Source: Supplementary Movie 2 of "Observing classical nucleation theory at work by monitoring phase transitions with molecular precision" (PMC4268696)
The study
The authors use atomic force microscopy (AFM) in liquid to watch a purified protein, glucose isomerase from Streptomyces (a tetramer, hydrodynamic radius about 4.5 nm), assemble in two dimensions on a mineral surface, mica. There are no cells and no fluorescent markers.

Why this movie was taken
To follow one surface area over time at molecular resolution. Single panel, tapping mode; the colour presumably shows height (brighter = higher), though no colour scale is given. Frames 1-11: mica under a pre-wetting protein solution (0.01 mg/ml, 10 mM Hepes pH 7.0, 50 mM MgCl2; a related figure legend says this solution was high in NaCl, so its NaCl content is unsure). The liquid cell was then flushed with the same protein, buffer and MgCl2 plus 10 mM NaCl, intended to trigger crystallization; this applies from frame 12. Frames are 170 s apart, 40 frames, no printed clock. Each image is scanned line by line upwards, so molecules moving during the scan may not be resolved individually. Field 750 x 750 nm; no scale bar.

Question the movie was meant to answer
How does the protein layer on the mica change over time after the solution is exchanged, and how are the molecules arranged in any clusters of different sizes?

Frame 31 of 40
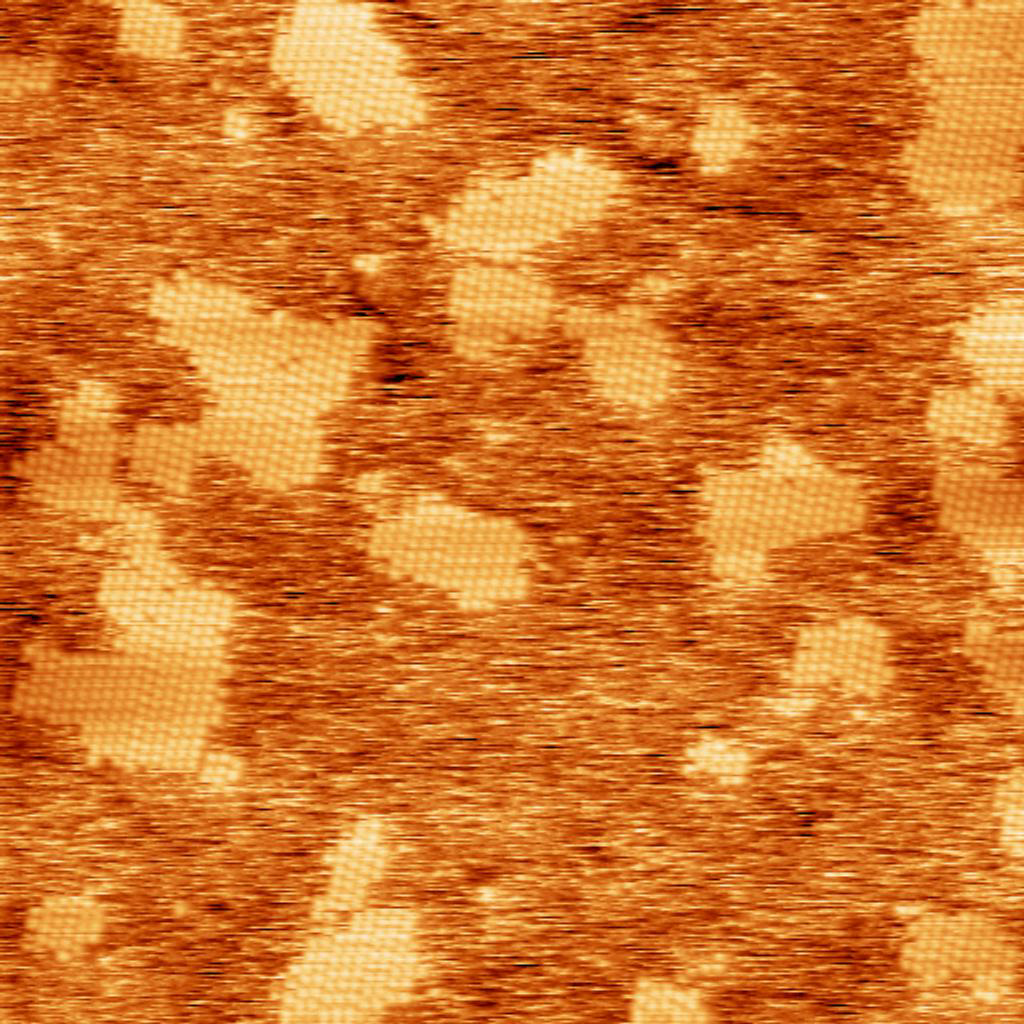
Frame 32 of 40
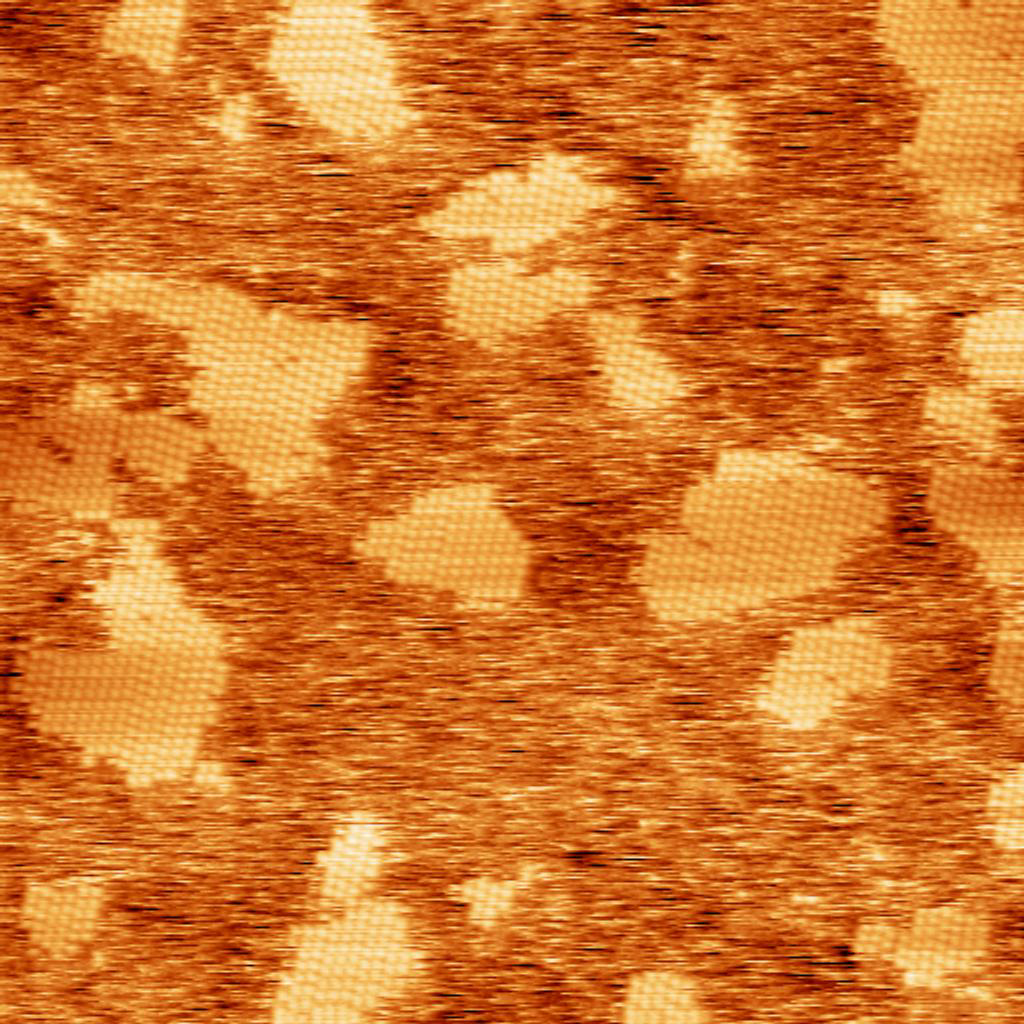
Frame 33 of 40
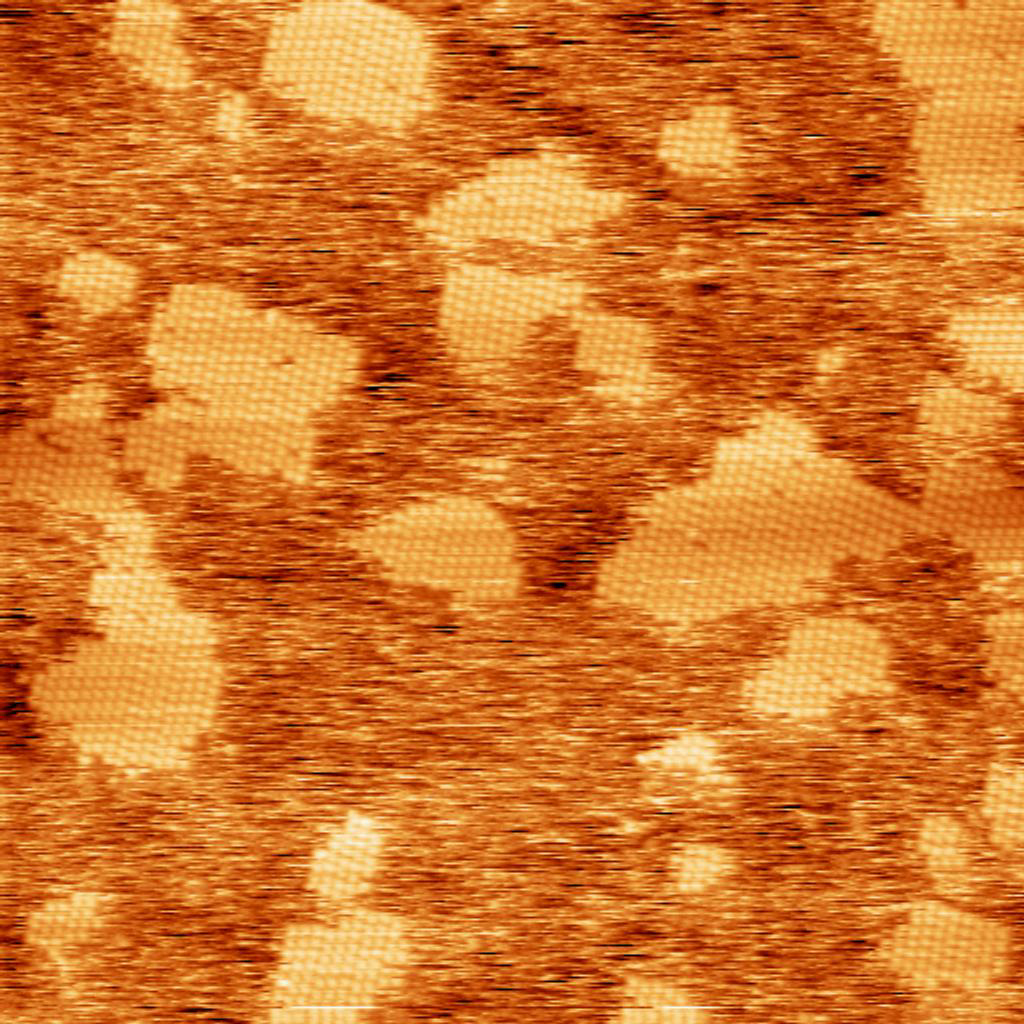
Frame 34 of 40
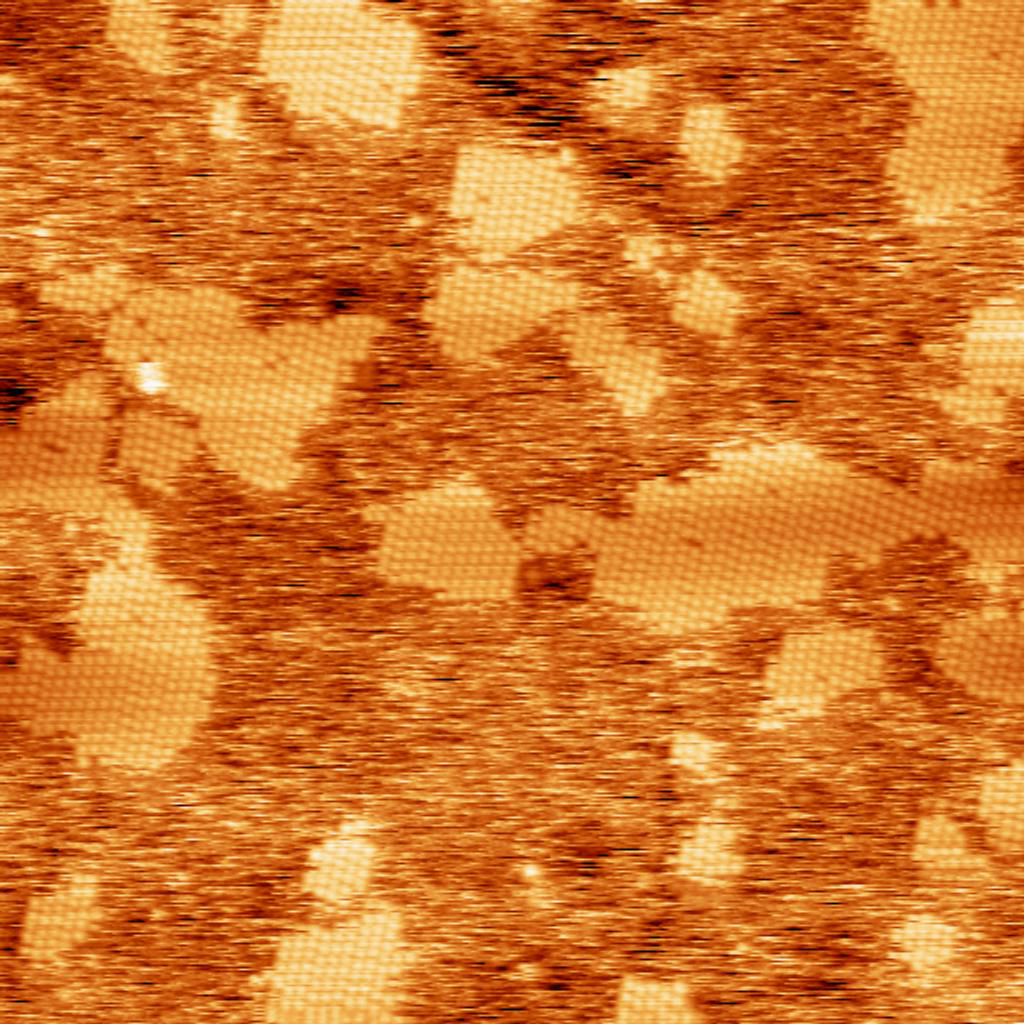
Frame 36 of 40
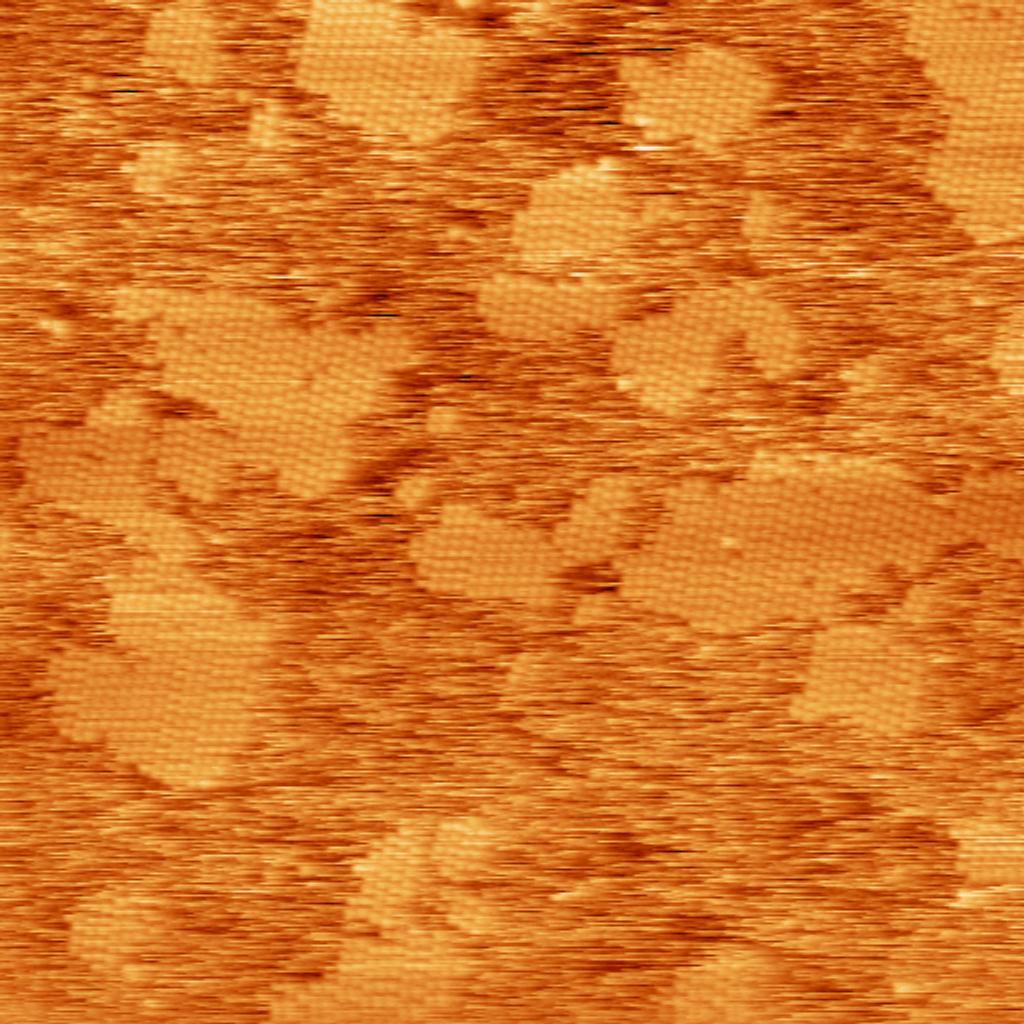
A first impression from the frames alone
A fragment broken from a crystal rejoins it apparently without a seam, unlike neighbours that nucleated separately. Frames: the arm extends by frame 32, is broken in frame 33 with an island near its former tip, is reconnected in frame 34, and is a broad arm with apparently continuous rows in frame 35, marked only by a few dark spots. The central-upper pair, first resolved as separate crystals, keeps its offset seam to frame 40. Inference: the fragment keeps its parent's lattice position, so whether two crystals fuse may depend on shared origin. This is a natural control for the idea that each crystal is pinned where it nucleated.

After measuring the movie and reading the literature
Broken crystal piece stays in register and rejoins
In one event, a patch cut off from the arm of a flat protein crystal kept the crystal's lattice position to within about a nanometre and the gap then filled in again, as expected if the patch does not slide on the mica.

What could not be shown comes first. The claim that shared origin decides fusion needs several fragments and several independent contacts. This movie gave 1 validated fragment and 2 measured contacts, and only 1 contact is clearly out of register. The other movie offers no test.

Glucose isomerase forms flat crystals on mica whose edges gain and lose molecules. In frame 32 one crystal has a thin arm. In frame 33 a patch of roughly 25-30 molecules stands beyond a gap of two or three columns; in frame 34 a narrow bridge joins it; in frame 35 the arm is broad, with three vacancies in a diagonal line. By frame 37 it has shrunk.

I aligned frames on the parent lattice. Across columns the patch lies within about 0.1 column (0.9 nm) of the parent's register. Along columns, five columns in frame 33 agree well with frame 35 (0.84) and less with frames 34 and 32 (0.59 each). Of 216 wrong parent windows, none match as well for frames 35 and 34, and 0.9% do for frame 32. The parent itself matches poorly in frame 32 (0.65), so survival from frame 32 to 33 is the weakest step. Direct peak matching was poor for frames 32 and 34, and a steady shift of 0.08-0.13 period remains, perhaps from image distortion.

The method can see mismatch: the central-upper pair is 0.65-0.87 column out in 6 of 6 frames. But the lower-left grain, with no demonstrated shared origin, is only 0.03-0.17 column off, and its seam opens and nearly closes. Also, 'seamless' is not proven: the crystal is full of twin-type shifts, as the paper shows, and phases near the join are noisy.

The simplest account of this event is that the neck dissolved, the patch stayed put, and the gap refilled on the old sites. Single-molecule exchange and the cause of the break are inferred; frames are 170 s apart. Chance renucleation is unlikely but not excluded.

The paper already attributes boundaries to lattice offset, shows negligible cluster diffusion, and marks coalescence beside this crystal. It does not describe the break. Later work on the same protein makes registry the condition for docking. What is new is the measured register of one fragment: an expected case of a known rule.

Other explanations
1. The arm tip dissolved and a new cluster nucleated in register by chance: about 10%. For: 170 s allows it, small clusters turn over (SI Fig. 8), and the frame 32 match is weak. Against: the along-column sequence rarely matches elsewhere (0-2%), and the column phase must match too. Epitaxy on mica could make chance matches commoner than these figures suggest.
2. The patch after frame 33 was replaced by growth from the parent: about 7%. It would give the same lattice and cannot be separated at this frame rate.
3. Missed by the scan or removed by the tip: a missed arm is under 5%, since streaky bare surface fills the gap over many scan lines; removal of the neck by the tip is not tested. The authors report a safe force range (SI Note 3).
4. A twin or stacking fault lies hidden in the join: possible. Columns step by about +-1/4 period with frequent sign changes in the parent as well, and columns 15-18 near the join have noisy phases. A seamless join is therefore not proven, only no offset beyond ordinary twin disorder.

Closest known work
PMC4268696 (source, opened) is nearest: same movie, same rule that lattice offset makes boundaries and clusters do not move. New here: only the measured register of 1 detached patch before and after rejoining. PMC8222410 (opened at passages): glucose isomerase nanocrystals dock when in registry and form boundaries when not; those are mobile, independently formed crystals in solution seen by cryo-EM. PMC8851477 (opened at passages): discusses flawless merging of crystalline protein particles; no detached 2D fragment. PMC10427646 (abstract opening only): coalescence of colloidal nuclei. Four searches found no report of a broken 2D protein crystal healing; this is a limited search.

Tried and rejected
Free 2D peak matching: poor in frames 32 and 34, so column phases were used instead; kept in the report as evidence against a precise match. Thresholded phase map: patch mostly below threshold, replaced by box demodulation. Automatic search for more events: segmentation joined streaky mica to crystals; no count taken. Lower-left grain as an out-of-register control: failed, it is nearly in register. Simulated null: supplemented by wrong-window and wrong-place nulls from the images.

